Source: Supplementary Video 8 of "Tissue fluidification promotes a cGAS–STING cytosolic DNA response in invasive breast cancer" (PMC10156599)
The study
The authors use human breast epithelial cell lines engineered to express the small G protein RAB5A when doxycycline is added. Earlier work showed that RAB5A restarts collective motion in densely packed, motionless monolayers. Here they ask how this affects cells and their nuclei.

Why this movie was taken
It is one of several tests of nuclear mechanics. Live MCF10.DCIS.com cells express mini-EGFP-Nesprin1 (shown in grey/white), which marks the nuclear envelope. Left panel, labelled CTR: control cell. Right panel, labelled RAB5A: RAB5A-expressing cell. One nucleus is shown per panel. Imaging was widefield with a 63x oil objective, one picture every 250 ms. The caption says 5 min and the Methods about 2 min, but the file has only about 102 frames, so the real duration shown is unsure; no clock is printed. For analysis, whole-nucleus drift and rotation were corrected by image registration; whether this was applied to the movie is not stated. Scale bar 10 µm.

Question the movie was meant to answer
How does the nuclear envelope outline behave over short times in control and RAB5A-expressing cells, and do the two differ?

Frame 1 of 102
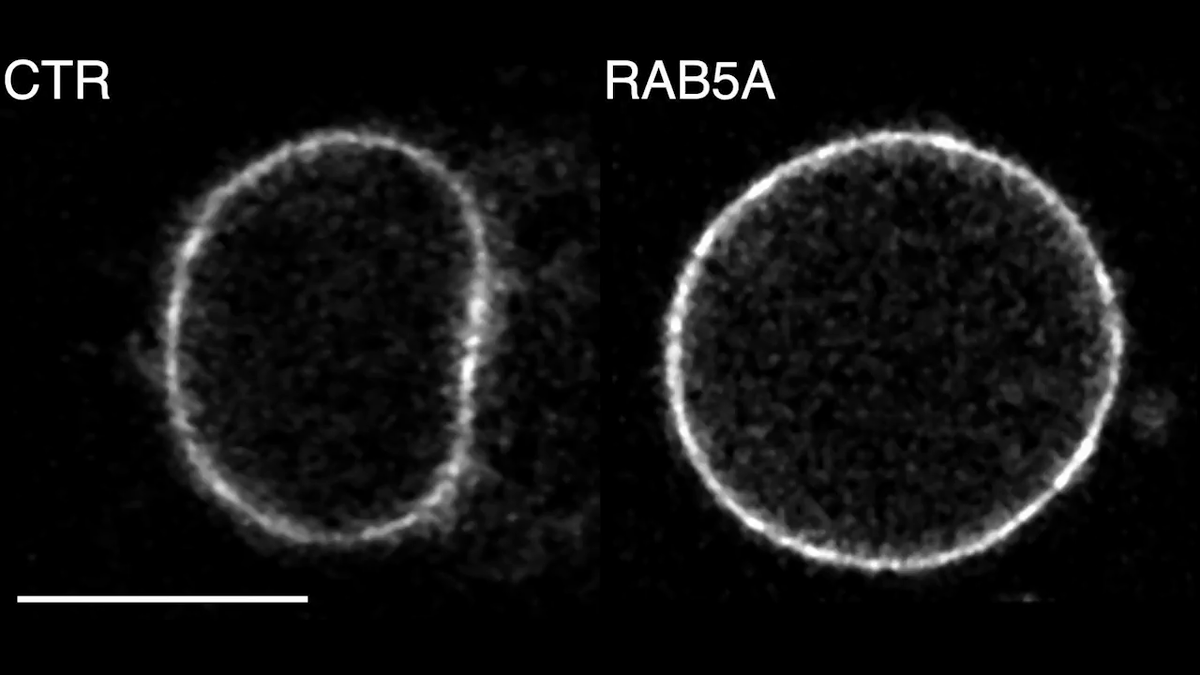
The nuclear envelope is a double membrane backed by the lamina and chromatin, and the cytoskeleton pulls and presses on it from outside. Nesprin1 is normally held in the outer membrane by binding SUN proteins across the lumen, forming the LINC complexes that couple the nucleus to the cytoskeleton. Here mini-Nesprin1 serves mainly to trace the envelope. In HeLa cells the envelope flickers within seconds, driven by thermal motion plus active nuclear and cytoskeletal forces, and the size of the flicker changes through the cell cycle (PMC10338514). Envelope tension, lamina and chromatin stiffness and outside confinement limit it. Sampling every 250 ms asks whether RAB5A, which drives early endosome traffic and reawakens motion in jammed monolayers, alters that balance.

At the start, the control nucleus is elongated, about 11 by 14 µm, and one long side is flattened to slightly indented, as if a neighbouring structure presses there or the envelope is slack; one frame cannot separate these. Faint reporter outside that side, with a smaller patch outside the opposite rounded side, is probably in the endoplasmic reticulum, which is continuous with the outer membrane. The RAB5A nucleus is larger in this plane, about 15 µm across, and almost round with a smooth rim. That would fit a tauter or evenly loaded envelope, but roundness alone does not measure tension, and this is one nucleus per condition.

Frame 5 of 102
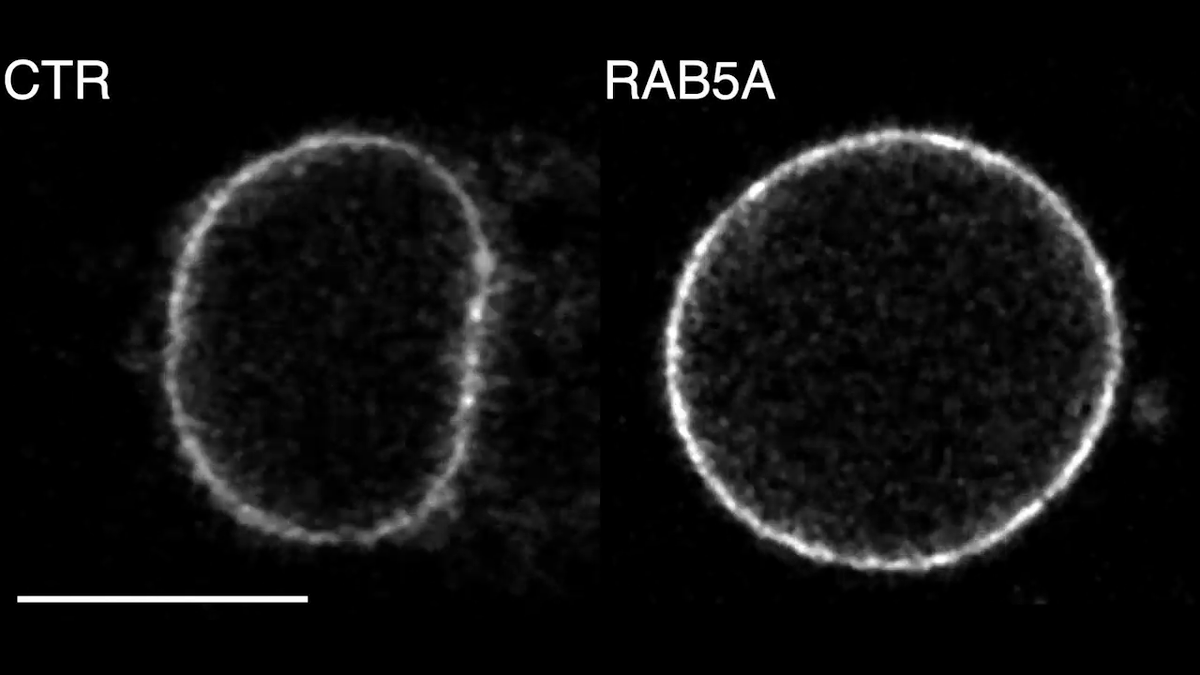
Neither nucleus changes its overall form over these four frame intervals, about 1 s if every acquired image was kept and several seconds if the file was thinned out. The control nucleus stays elongated and keeps its flattened long side, whose concavity stays near 0.1 µm. That side and the lower corner next to it shift back and forth by only about 0.1 µm, well under the thickness of the blurred rim, without progressing inward or outward. This could be real envelope flicker, with chromatin and cytoskeleton jostling a locally slack membrane, but noise in a dim rim could produce much of it.

The persistence of the flattening suggests a sustained load or a stable resting shape rather than a passing fluctuation. The RAB5A nucleus holds its round, smooth outline with even less displacement, which would fit a tenser envelope, although its sharper, brighter rim also makes it look steadier. Mini-Nesprin1 is denser along the flattened side of the control nucleus than elsewhere, while individual bright spots change too much from frame to frame to follow as protein clusters yet.

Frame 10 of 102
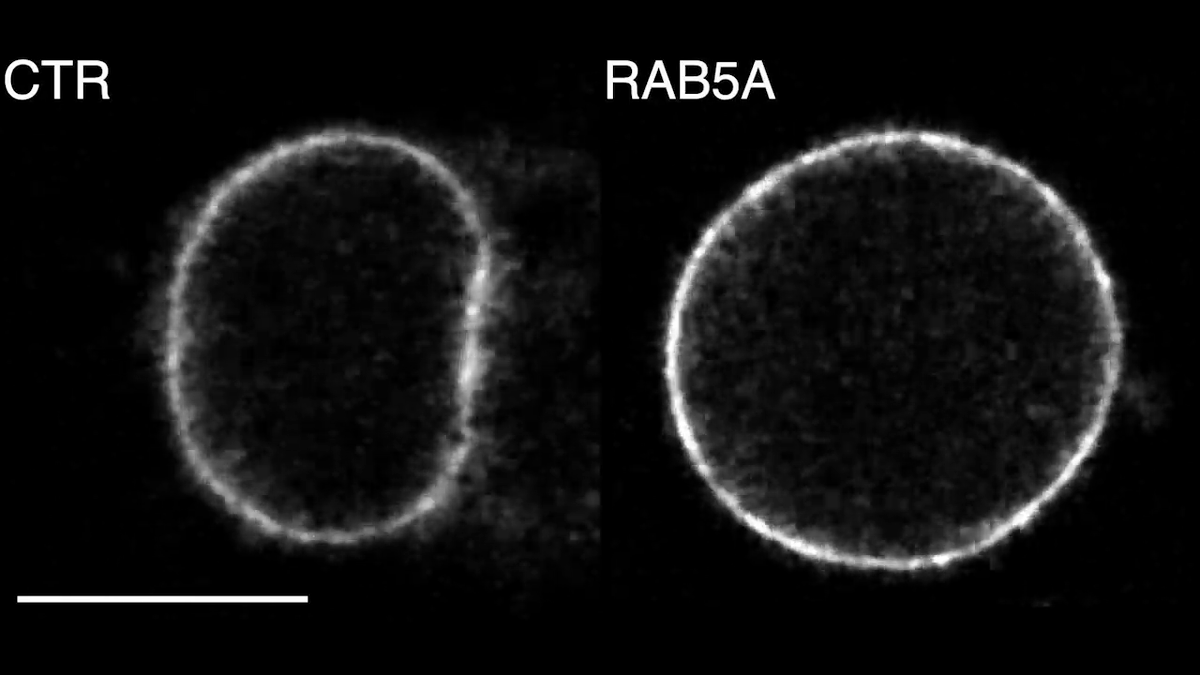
The control envelope still flexes locally around a stable overall shape. Its flattened side dips to about 0.2 µm deep near mid-height for one frame, two frames before the end, flattens again, and dips by a similar amount in the last frame. The dip does not deepen from one appearance to the next, so this is a reversible fluctuation smaller than the rim is thick, and measuring noise could supply part of it. Its recurrence on the same side probably means that stretch of envelope is softer or more exposed to cytoskeletal jostling than the rest.

Mini-Nesprin1 signal also rises along a few micrometres of that side in the last frame. If frames are 250 ms apart, membrane diffusion would hardly gather protein over that distance, so a tilt of the envelope or a focus change is likelier than recruitment.

The RAB5A nucleus keeps its nearly circular outline with no displacement above the noise. The slight straightness of its upper left shoulder shows no measurable change. The contrast continues to fit a tauter envelope without proving it.

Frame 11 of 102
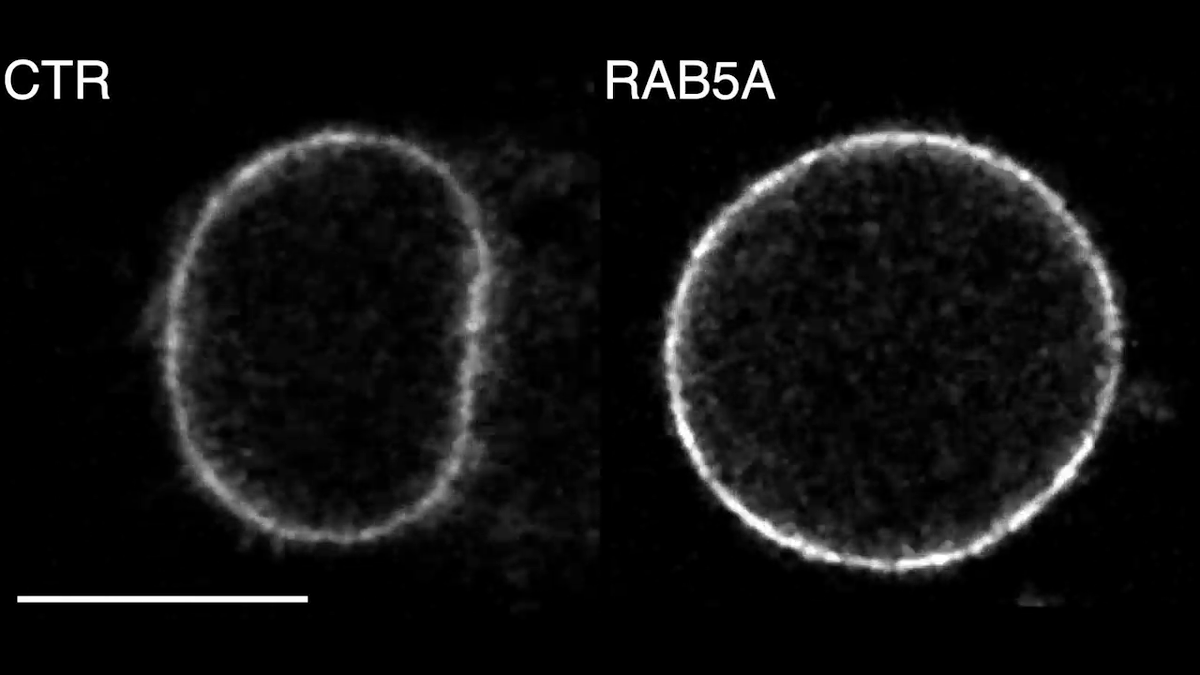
The control envelope relaxes again along its flattened side. The shallow dip loses nearly half its depth within one frame, from about 0.18 to 0.10 µm, while the nucleus keeps its elongated form. The change is smaller than the rim is thick, so this is the return half of a small fluctuation, with noise still able to account for part of it. A quick return would fit a slack envelope held near its resting shape by the lamina and chromatin, although the cause of the flattening remains unknown.

The extra mini-Nesprin1 brightness on that side fades at the same time. Such a fast loss supports the earlier reading that the envelope tilted or shifted in focus, or that the signal was noisy, and argues against a stable build-up of protein.

The RAB5A nucleus stays nearly round. Its slightly straight upper left shoulder does not move by more than the noise, so no flicker of its envelope can be claimed here, and one nucleus cannot show how RAB5A changes the flicker.

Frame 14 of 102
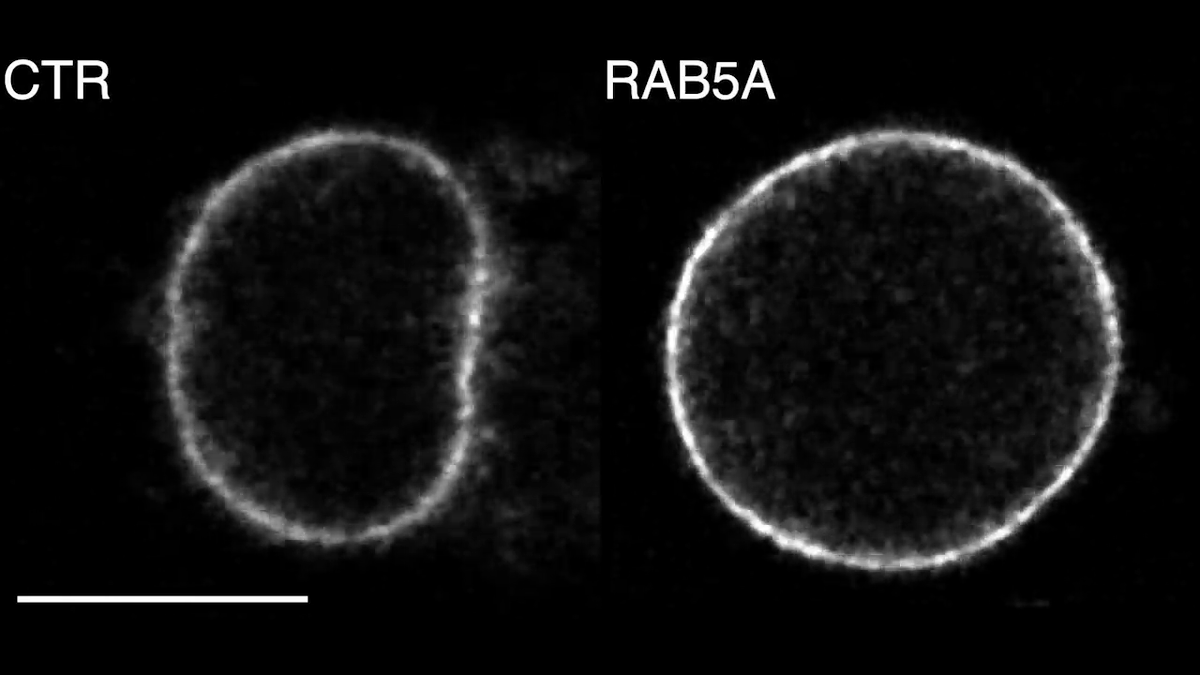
The control envelope bends inward again on its flattened side, now more clearly than before. That side first straightens, with an angular bend near the lower corner. By the last frame the corner has rounded out and a shallow dent lies higher, just below the middle of the side. The inward shift is still only a few tenths of a micrometre at most, so noise and focus could exaggerate it. An inward bend in one place as the neighbouring stretch rounds out would fit a slack envelope passing small undulations along itself, although a cytoskeletal push from outside could also produce it. The opposite side flattens slightly too, giving a faint waist that hints at the whole nucleus being deformed, but one frame cannot establish this.

The RAB5A nucleus stays nearly round, and its slightly straightened upper left shoulder persists without deepening. That shoulder is therefore more likely part of its resting shape than a passing fluctuation, and the smaller motion still fits a tauter envelope.

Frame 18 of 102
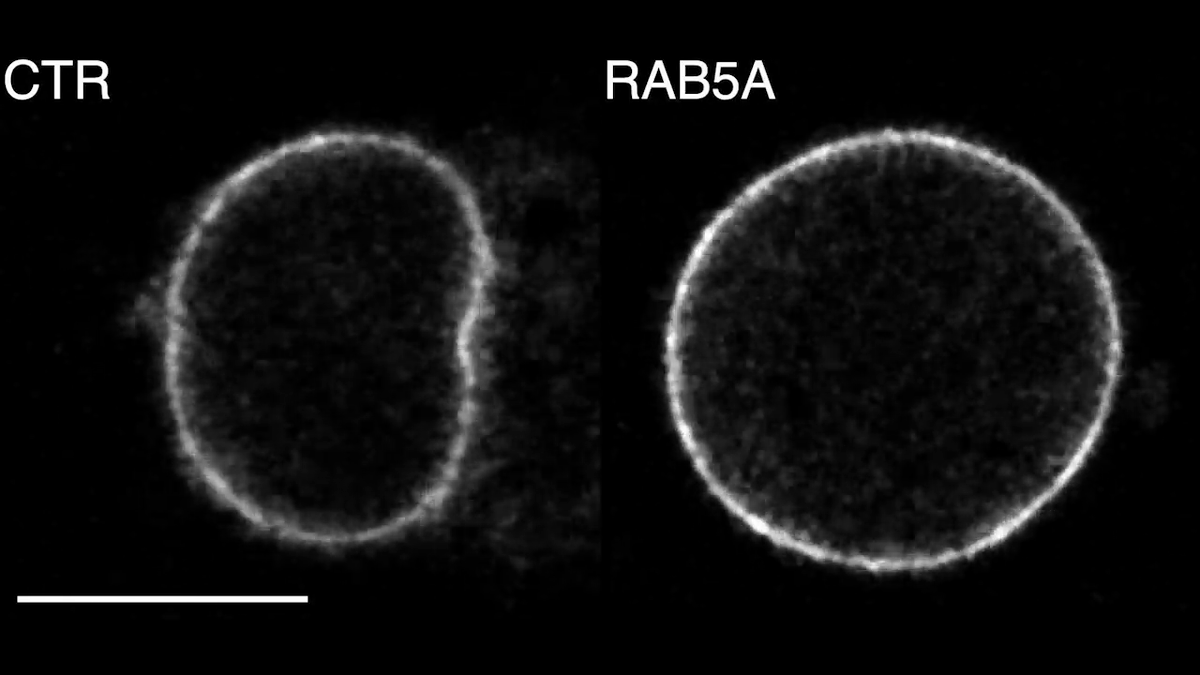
The control envelope carries its dent up the flattened side while the dent deepens. Just below the middle at the start, it moves up by about 1.4 µm within two frames and then holds near mid-height as a small notch. Its depth grows from about 0.2 to nearly 0.4 µm, and the stretch it leaves behind moves back outward. Although the side looks nearly straight one frame in, the inward displacement there only spreads out and never vanishes, so this reads as one dent shifting along the envelope rather than one closing and another opening.

The bend spans several neighbouring frames and now reaches about the thickness of the rim, so noise alone is unlikely. Slack envelope could pass a dent along itself, but a passive sheet would more readily relax in place. A load sliding outside, such as a filament, vesicle or perinuclear organelle, would explain a moving and deepening dent well; none of these is labelled.

The RAB5A nucleus stays nearly circular. Its upper left shoulder keeps the same faint straightness within the noise, consistent with a resting shape.

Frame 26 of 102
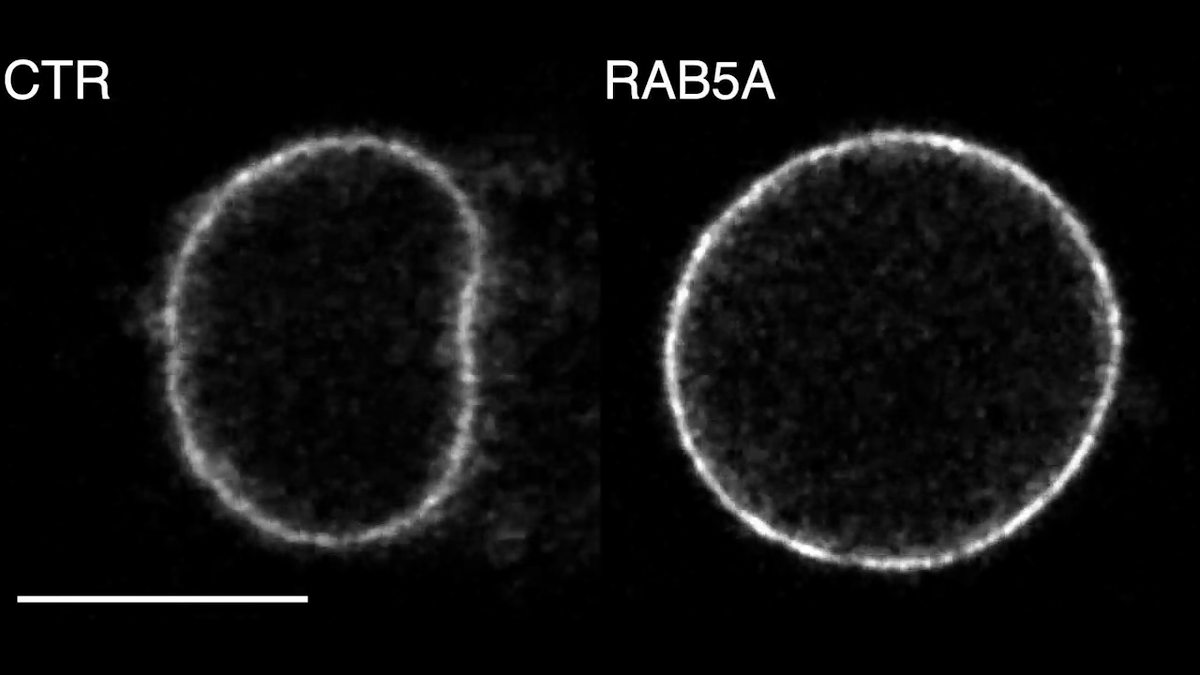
The control envelope drives its dent deeper and farther up the flattened side before letting it open out. The dent reaches almost 0.5 µm about three frames in, then loses more than half that depth over the next two frames as it comes to lie just under the upper shoulder, about 2 µm above where this interval began. Together with the earlier shift it has travelled some 3.5 µm in nine frames, about 0.4 µm per frame. If frames are 250 ms apart, that is about 1.5 µm per second, a speed within reach of microtubule motors, so cargo or a filament sliding past the nucleus is an attractive guess. A ripple in slack membrane cannot be excluded.

Once the dent has faded, the side bows inward again over several micrometres, to about 0.3 µm. A short, sharp bend costs more bending energy than a broad one, so elastic resistance from the lamina and chromatin would probably favour such a shape after a local push. The side remains concave at the end, so a steady outside load may add to the moving one.

The RAB5A nucleus stays nearly round and shows no displacement above the noise.

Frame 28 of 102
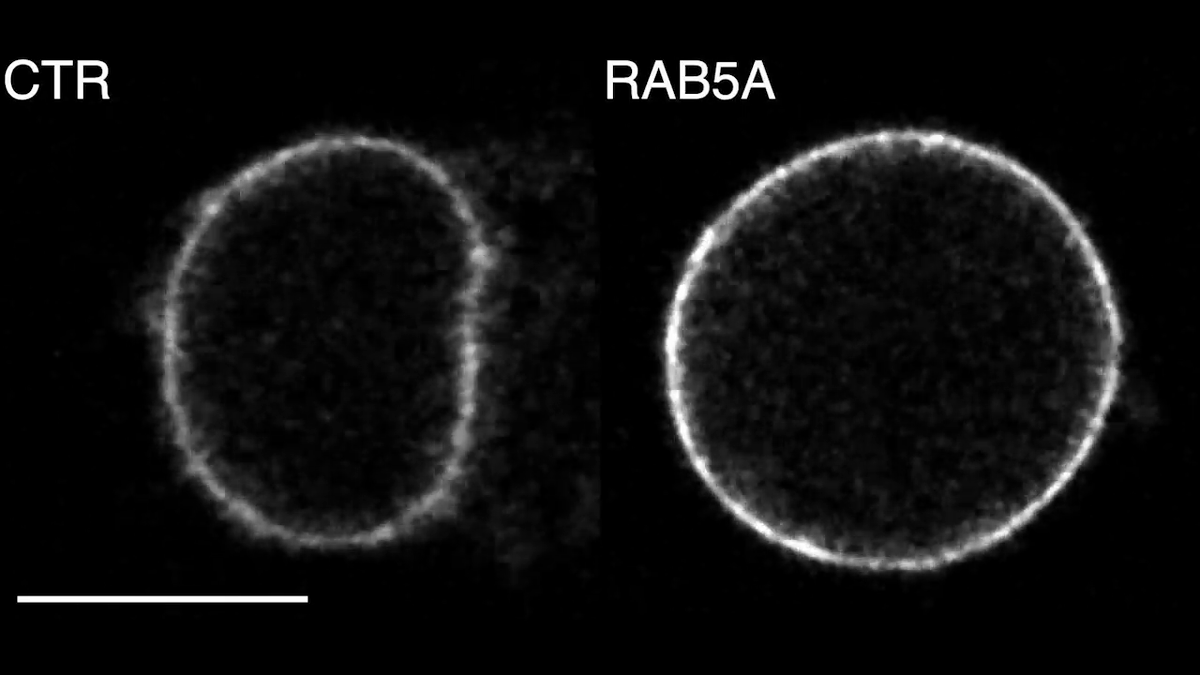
The control envelope gives up part of its broad concavity, which drops from about 0.3 to 0.2 µm as the flattened side becomes straighter. The upper shoulder moves out by roughly 0.15 µm within one frame and turns more angular, while mid-height fills by a similar amount. These shifts fit a slack envelope springing back against the lamina and chromatin once a load eases. They approach the limit set by noise, and a local pull on the shoulder from the cytoskeleton could also sharpen it.

The return of an angular shoulder shows that the smooth, broad curve was one passing state rather than the end of a steady smoothing.

Mini-Nesprin1 brightens slightly at that corner in the last frame, probably because tilted membrane, or adjoining ER, overlaps there.

The RAB5A nucleus remains nearly round, with no displacement above the noise, so the contrast in flicker persists.

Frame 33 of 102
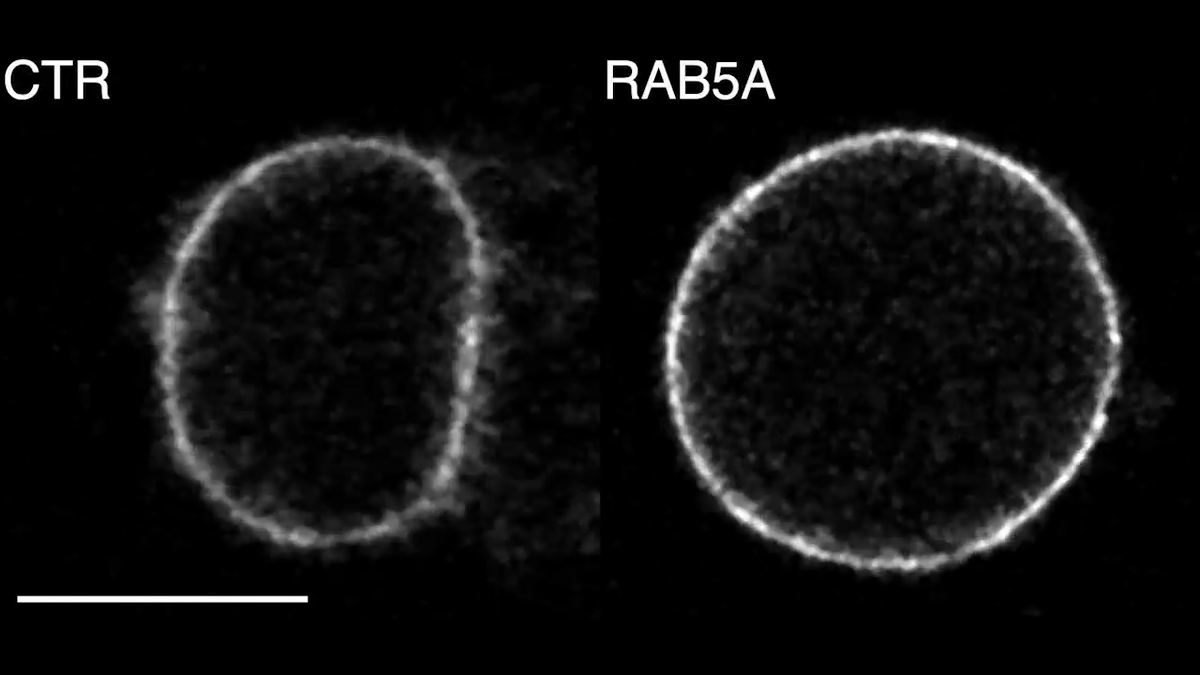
The control envelope loses its concavity: over five frames the flattened side goes from a dent of about 0.2 µm to nearly straight. Mid-height moves outward by roughly 0.13 µm, and the lower corner draws in by about 0.1 µm in the last frame, leaving a slope that tapers toward the lower end. The side therefore recovers almost completely after having been pushed in by up to half a micrometre, so the indentation was elastic rather than a lasting crease. Lamina and chromatin springing back would do this, as would the departure of an outside load.

The shift at the lower corner is close to the noise and cannot show that bending prefers that spot. A dent that travelled and then disappeared fits a passing load better than a fixed weak point, though both could contribute.

Mini-Nesprin1 brightness at the upper shoulder has faded, which fits membrane tilt or overlap better than lasting recruitment.

The RAB5A nucleus keeps its round outline within the noise, so its envelope still shows less bending.

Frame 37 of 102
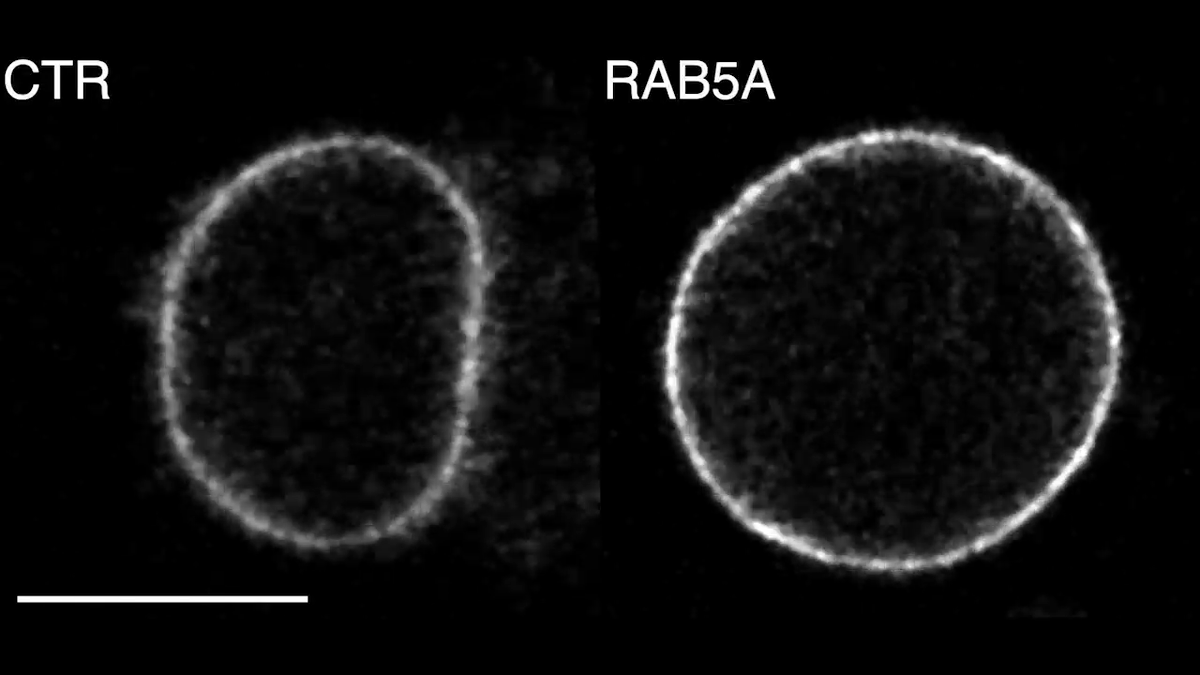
The control envelope is quiet. Its flattened side stays almost straight, with a concavity of no more than about 0.13 µm, and the lower corner moves back out by only about 0.1 µm, close to the noise. The overall form does not change. After the large travelling dent, this calm suggests that the forces pushing the envelope come in episodes, and that the near-straight side is the shape it returns to when they ease. Steady thermal jostling alone would not favour such long gaps between large dents, though a run of this length could also occur by chance.

Mini-Nesprin1 stays brighter along the middle of that side than elsewhere on the rim, probably because of adjoining ER or envelope seen at a tilt.

The RAB5A nucleus stays nearly round and equally quiet. In this interval the two envelopes differ less than before, so the contrast depends mainly on the control nucleus's episodes of denting. Lower flicker under RAB5A still fits a tauter envelope without measuring tension.

